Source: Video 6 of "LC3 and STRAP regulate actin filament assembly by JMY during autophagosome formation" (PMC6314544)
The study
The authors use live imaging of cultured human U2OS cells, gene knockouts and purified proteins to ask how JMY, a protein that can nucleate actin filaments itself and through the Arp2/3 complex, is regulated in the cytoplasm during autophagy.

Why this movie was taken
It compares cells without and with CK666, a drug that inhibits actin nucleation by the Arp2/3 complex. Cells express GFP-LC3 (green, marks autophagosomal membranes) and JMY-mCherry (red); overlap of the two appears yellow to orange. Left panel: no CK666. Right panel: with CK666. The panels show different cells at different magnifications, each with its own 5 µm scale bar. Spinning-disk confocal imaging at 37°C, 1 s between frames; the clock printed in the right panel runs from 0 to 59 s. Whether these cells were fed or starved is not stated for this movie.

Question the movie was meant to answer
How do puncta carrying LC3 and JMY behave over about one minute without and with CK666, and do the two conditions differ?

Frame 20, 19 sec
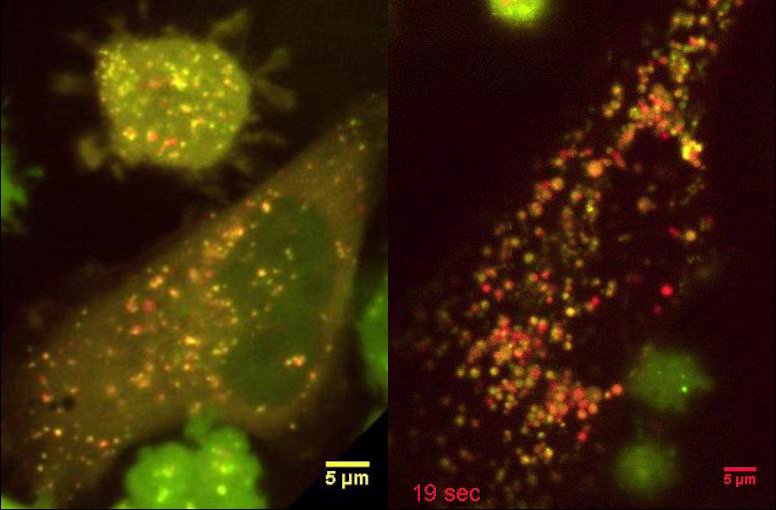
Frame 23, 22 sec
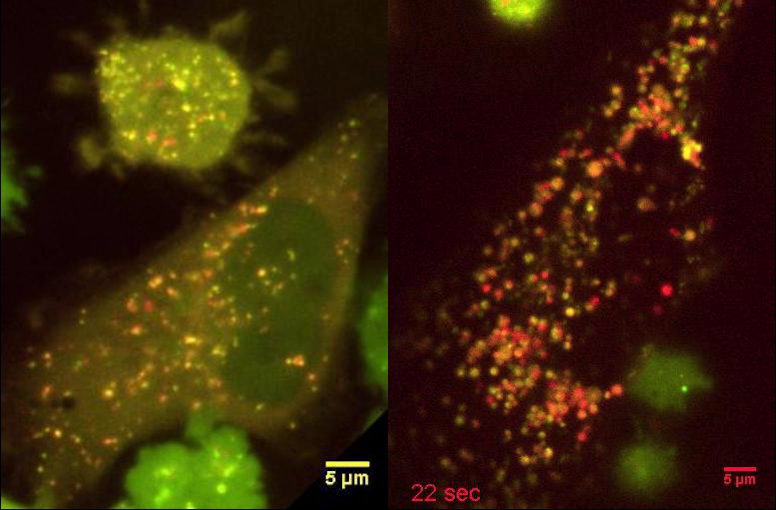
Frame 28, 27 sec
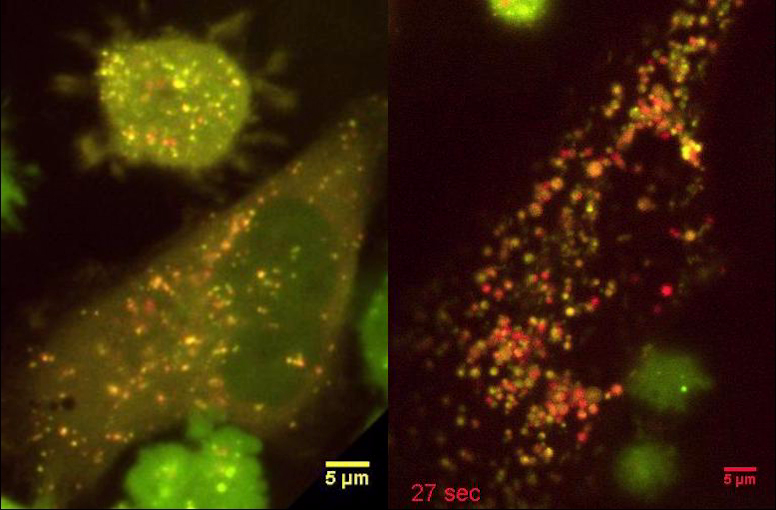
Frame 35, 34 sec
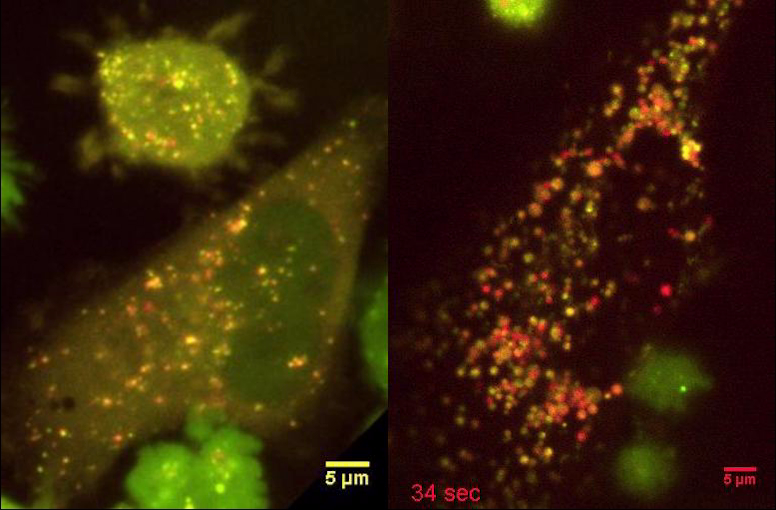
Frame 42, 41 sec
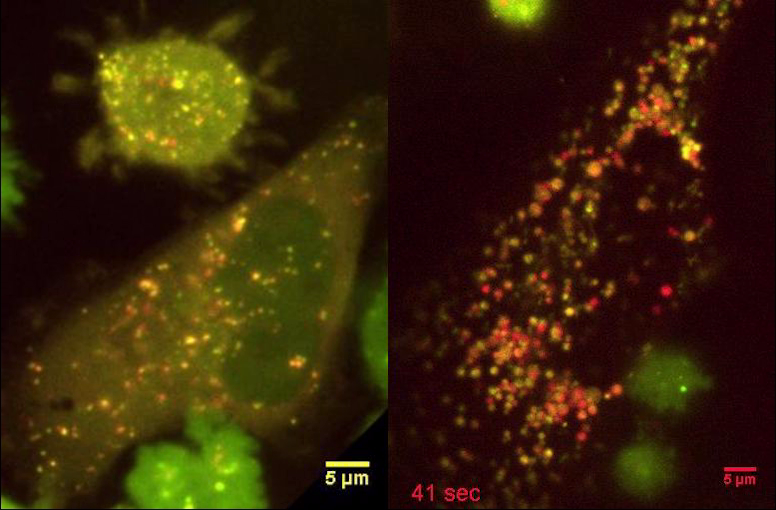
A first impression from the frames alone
A crescent-like JMY/LC3 compartment loses its form and is replaced by a JMY-rich streak. Seen: the outer member of the pair looks open or crescent-like around 16-28 s, with uneven LC3 and JMY. By about 38 s it has lost its compact form. A streak richer in JMY than in LC3 slants about 3 µm away at 39-41 s, bends near 44 s and is largely gone by 48 s. The inner, JMY-rich member stays compact for most of this time. The notes describe the streak but not the crescent shape before it. Inference: a cup-shaped or tubulating membrane could be remodelled by actin that JMY assembles, or JMY could decorate a short-lived actin tail. LC3-poor, JMY-rich material would also fit sorting of JMY into a tubule. Aligned small puncta or a focus change remain possible.

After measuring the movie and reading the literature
A thin streak grows from an autophagy compartment
In one event in one untreated human cell, a compartment carrying the actin regulator JMY and the autophagy marker LC3 appears to extend a streak at about a third of a micrometre per second for five seconds, after which the streak seems to come away while the compartment stays in place; what the streak is made of and what drives it are untested.

Limits first: this is 1 event in 1 cell, not identified again in sampled frames of 4 other movies. No membrane, actin or microtubule label is present here, and my counts with and without CK666 failed because puncta are too crowded.

The first reader described a crescent-shaped JMY/LC3 compartment that loses its form and is replaced by a JMY-rich streak about 3 µm away. The outer compartment does look C-shaped, best at frames 19-23, but LC3 resolves it into two or three spots: a cluster of small vesicles is as likely as a cup. It is not lost; it keeps its position for all 60 frames while it and its streak-free neighbour dim.

The streak starts earlier than reported and is joined to the compartment. Its tip lies 2.03 µm from the body centre at frame 37 and 3.80 µm at frame 42, about 0.31-0.35 µm/s, in uneven steps. Connection is lost at frames 43-45, a bent filament lies farther out at 44-46, and it is gone by 49. There is no drift or global focus change.

Some measurements cut against a clean story. The mask rejoins body and far piece at frame 46, and the fixed-line profile is continuous at 43 and 46-48. The streak's width is not resolved. Short ridges appear in the same area earlier, and about 20 other lines in this cell score as high or higher.

Its JMY/LC3 ratio (1.3-1.65, frames 38-46) is slightly below the parent's (1.67-1.92) and above the median punctum (1.28); frame 47 alone reaches 2.12. That argues against JMY sorting and against a bare actin tail.

The best reading is a JMY/LC3 tubule or narrow carrier drawn from a fixed compartment, probably then released. The speed resembles that of JMY/LC3 puncta in the paper, but the force is untested. Aligned moving puncta remain a serious rival. Nothing links the earlier arc to the streak.

Novelty is limited. The paper states that JMY and LC3 occasionally colocalize on tubules, with long ones in Video 2 and Fig S2A, and Fig S5C shows a JMY crescent on an omegasome. I could not open the Fig S4 image. The related factor WHAMM drives autolysosome tubulation. What remains is one time-resolved growth event, worth scoring with Lamp1 and actin labels in wild-type, JMY-knockout and CK666-treated cells.

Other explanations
1. A moving carrier or aligned small puncta beside the body (about 0.27). For: frame 43 shows two puncta, many small puncta move here, short ridges occur in this area earlier, many chance rows are detected elsewhere. Against: frames 39-42 show an even line joined to the body with an advancing tip.
2. Stationary filament tilting or coming into focus (about 0.08). For: one plane; inner member dims at the same time. Against: no global focus step, later outward displacement.
3. JMY decorating an actin tail (about 0.06). For: JMY builds comet tails. Against: LC3 runs along the streak near the parent's ratio; in the paper JMY sits on the vesicle at the head of the tail (Fig 2A).
4. Sorting of JMY into an LC3-poor tubule (about 0.03): ratio not above the parent's in frames 38-46; frame 47 alone (2.12) goes the other way.
5. Phagophore cup turning into the streak (about 0.01): the body persists and the arc had broken into lumps about 10 s before.

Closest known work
Nearest: PMC6314544 (opened; source). Same proteins and cells, JMY/LC3 on membrane tubules, JMY crescents on omegasomes. Left as new: one time-resolved case of a streak growing from, and apparently leaving, a resident compartment.
PMC6697732 (opened by keyword): WHAMM, a related factor, promotes actin-driven autolysosome tubulation; proto-lysosomes form by scission of tubules. Differs in protein, cells (NRK) and prolonged starvation.
PMC4532831 (opened by keyword): JMY expression induces elongated autophagosomes, and elongated actin/LC3 structures are seen; no time-lapse of extension in the passages read.
PMC4967107 (review, opened by keyword): no JMY tubule event in passages read.
PMC4585463 and PMC5632962 (abstract only): autolysosome tubulation, and toxin-induced dynamic LC3 tubules.

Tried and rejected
A ridge detector meant to count tubules with and without CK666 found the streak (per-frame hits differ with threshold, within frames 37-47) but returned 56-158 objects per frame in crowded fields. A stricter line detector found it at 37-47 but gave 69 events left and 61 right, many evidently rows of puncta, with about 20 on the left scoring as high or higher (an earlier version gave no output). Neither supports any statement on CK666. Replacement of the body was rejected from its fixed position. Sorting into an LC3-poor tubule is disfavoured by ratios in frames 38-46, with frame 47 the exception.

